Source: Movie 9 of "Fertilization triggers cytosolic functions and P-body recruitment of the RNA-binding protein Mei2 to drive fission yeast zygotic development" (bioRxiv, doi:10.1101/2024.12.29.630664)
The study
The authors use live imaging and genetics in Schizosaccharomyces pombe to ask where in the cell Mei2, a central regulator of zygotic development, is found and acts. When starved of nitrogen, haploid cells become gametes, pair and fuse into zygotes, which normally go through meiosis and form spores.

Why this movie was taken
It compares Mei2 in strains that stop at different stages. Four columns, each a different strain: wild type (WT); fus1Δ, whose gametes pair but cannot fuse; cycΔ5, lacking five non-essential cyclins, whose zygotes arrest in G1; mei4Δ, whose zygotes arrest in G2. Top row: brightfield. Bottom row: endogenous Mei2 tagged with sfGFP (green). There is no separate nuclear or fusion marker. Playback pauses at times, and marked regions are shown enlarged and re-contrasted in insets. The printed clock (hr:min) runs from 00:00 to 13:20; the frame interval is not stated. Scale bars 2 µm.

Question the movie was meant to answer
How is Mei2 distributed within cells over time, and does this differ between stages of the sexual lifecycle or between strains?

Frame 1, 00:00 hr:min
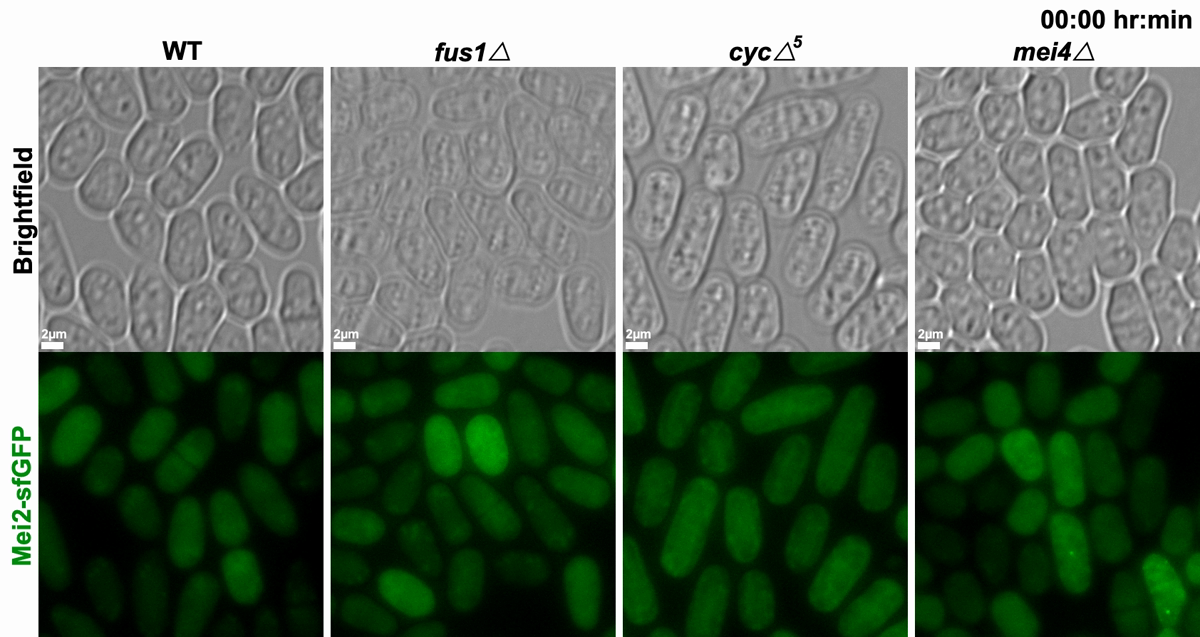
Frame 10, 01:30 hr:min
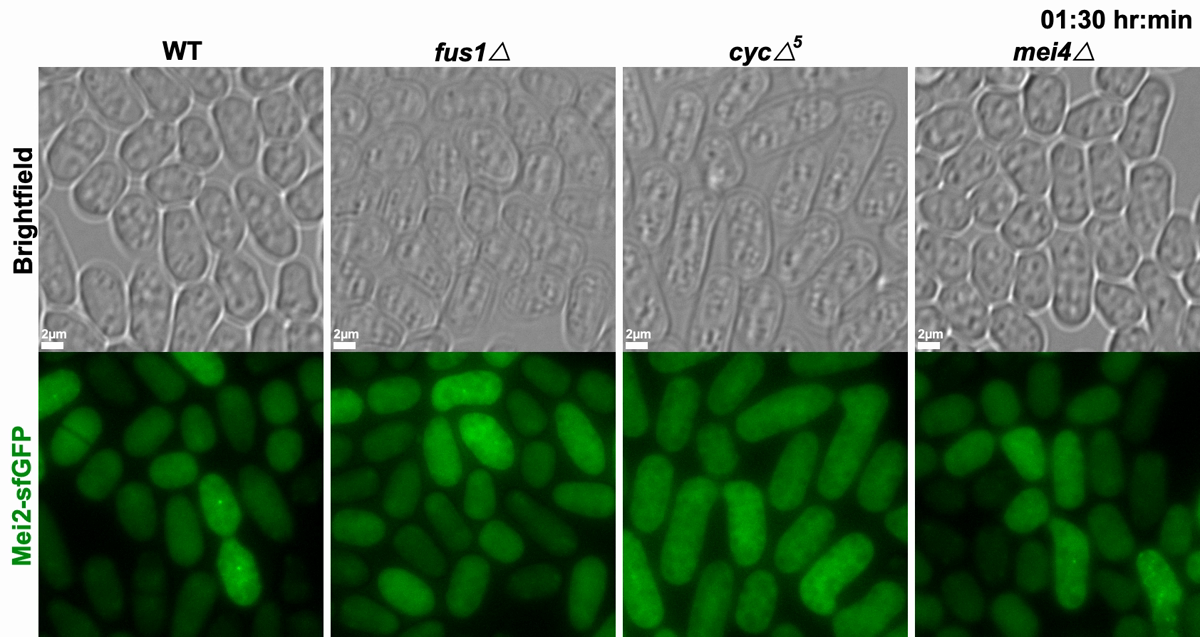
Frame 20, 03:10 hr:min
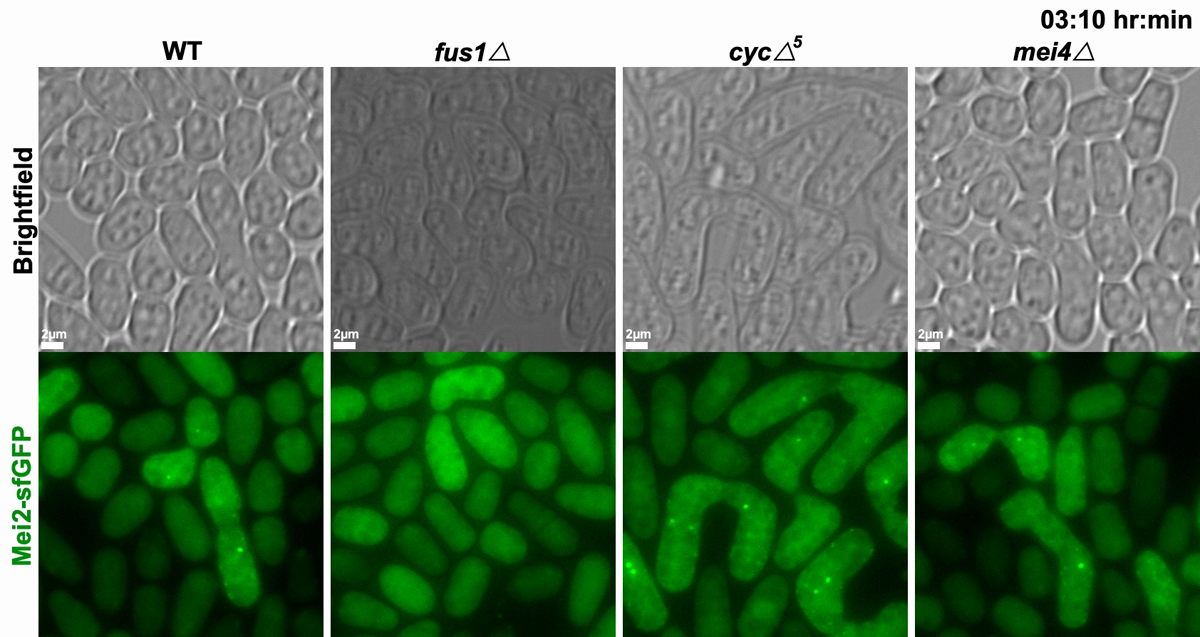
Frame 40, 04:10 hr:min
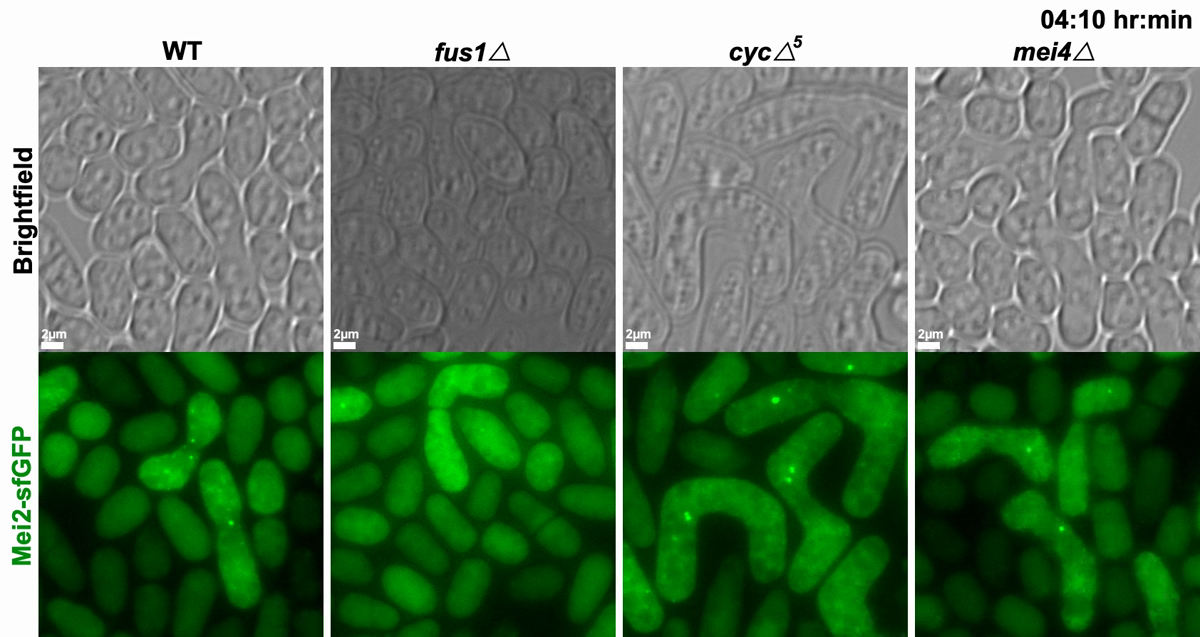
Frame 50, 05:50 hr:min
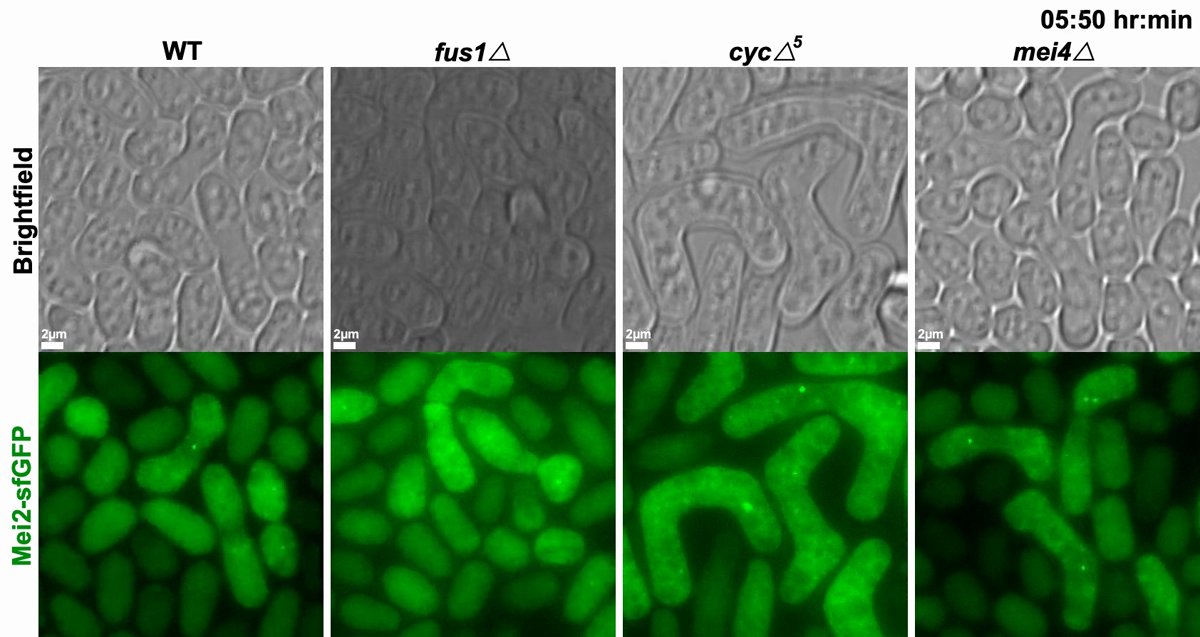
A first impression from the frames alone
A sharp Mei2 dot forms in each partner before cytoplasmic mixing. Seen: both WT partners have one sharp dot by about 01:10, while a dark gap separates them and their Mei2 levels still differ. Later WT pairs and the U-shaped cycΔ5 pair also carry one dot per partner before levels even out, and fus1Δ cells show a weaker version. Established: Mei3, which relieves Pat1 inhibition of Mei2, is induced by factors from both mating types after fusion, and the Mei2 dot is usually treated as a meiotic structure. Inference: in gametes, some Mei2 can probably assemble at meiRNA before full Pat1 inactivation, perhaps through pheromone-induced sme2 RNA or local escape from Pat1. Dot assembly would then not be the commitment step. No nuclear marker is present.

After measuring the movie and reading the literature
Meiosis protein forms nuclear dots before mating fusion
Before two mating fission yeast cells fuse, at least one and sometimes both of their nuclei already assemble a bright dot of the meiosis regulator Mei2; this is real, but the source paper itself reports and plots it.

Starved fission yeast gametes pair, fuse, and only then make Mei3, which frees the RNA-binding protein Mei2 from Pat1. The nuclear Mei2 dot is usually treated as a meiotic body. The first reader saw it in each partner before cytoplasmic mixing in Movie 9.

What cannot be tested comes first. Movie 9 has no nuclear or fusion marker, and no movie here reports meiRNA, the sme2 locus or Pat1 activity in gametes. Cause is therefore untested.

The named wild-type pair is as described. The lower partner gains a dot at frame 6 (00:50) and the upper at frame 7 (01:00), with none detected in frames 1-3. Their Mei2 levels stay unequal (ratio 1.14-1.28) until frame 10 and even out at frame 11, 40-50 minutes after the dots. Two further wild-type pairs look alike by eye, without timed fusion. The neck's darkness is not a good clock, because it returns after mixing.

Movie 2 supplies the missing markers. A dot in at least one partner precedes mCherry entry in 4 of 4 wild-type pairs examined, two measured and two by eye. A dot in both partners beforehand is clear in only 1 of 4; in pair A the M-cell has none until the frame of entry. So 'in each partner' holds for some pairs and is not a rule. Detection is also intermittent from frame to frame. In the two measured pairs the early dots overlap the nuclear marker. Dots form in both partners of the one mei3Δ pair before entry, and in fus1Δ cells that cannot fuse. An open pore, a P-body focus or noise are therefore unlikely explanations of the pre-fusion dot.

The interpretation is partly supported: assembly without fertilization or Mei3 stands, and dots without meiosis argue that assembly is not commitment. Pheromone-induced sme2 RNA and local escape from Pat1 are guesses. Dependence of the gamete dot on meiRNA is inferred from meiotic cells; Fig. S4D shows meiRNAΔ zygotes only.

None of the observation is new relative to the source. Its text states it, Fig. 2A-C and Fig. S4A show it with markers, Fig. 4E marks it in the Movie 9 strains, Fig. 8 draws it in the gamete, Movie 2 is titled for it, and the Discussion weighs it against earlier reports. The nearest other paper opened, PMC4077057, concerns the dot's dependence on meiRNA in meiosis. Searches found no earlier timing against fusion, but the credit is the preprint's. Real, well controlled there, already reported: a low score.

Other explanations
(1) A pore is already open when dots form. Test: mCherry entry; dots precede it in 4 of 4 WT pairs, and fus1Δ makes dots. Caveat: 10 min sampling, and in pair A the M-cell dot appears only in the entry frame, so that dot may follow fusion. Probability 0.03 for the general claim; cannot be run in Movie 9 itself. (2) Cytosolic P-body foci. Test: NLS-BFP overlap, passed for the pre-entry dots of the 2 pairs measured; no direct Edc3/Dcp2 overlay measured by me in gametes; the paper reports none there. Probability 0.02. (3) Noise, focus or display scaling. Test: spot strength against in-cell spread, persistence and movement, passed; intermittent detection in Movie 2 goes against single-frame timing. Probability 0.01 as sole cause. (4) Partial release from Pat1, or Pat1-independent assembly as Mei2 and RNA rise: not distinguishable; the authors' Fig. 8 model draws phosphorylated Mei2 in the gamete dot, which favours no release but is a model, not data.

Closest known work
Nearest: the source preprint 10.1101/2024.12.29.630664 (opened by passages): the same finding with nuclear and fusion markers, fus1Δ and mei3Δ; nothing of the observation is left as new. Nearest other paper opened: PMC4077057 (passages), Mei2 dot at sme2 depends on meiRNA in meiotic cells; the passages do not time it against fusion. PMC6789587 (passages), meiRNA review; nothing on gametes before fusion found. PMC7815208 (passages), Mei3-Pat1-Mei2 signalling after fusion; no gamete dot found. PMC6898681 (passages), sme2 RNA-protein bodies in pairing, scored from karyogamy on. PMC10547172 (not opened, listing only), rad24 allele.

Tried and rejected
Open-pore rival: tested with mCherry, not supported in 4 of 4 WT pairs, but not testable in Movie 9. P-body rival: NLS-BFP overlap argues against it in 2 pairs. 'In each partner' as a rule: narrowed, since pair A's M-cell had no dot before entry and only 1 of 4 is clearly both. Neck darkness as a fusion clock: rejected, it refills only transiently. Level-evening as a fusion proxy: agrees within one frame in pair A only (1 pair). Brightfield timing: too poor. Frozen frames: only the pause at 27-39. Movie 8 unusable at the zoom viewed. One script failed on syntax.

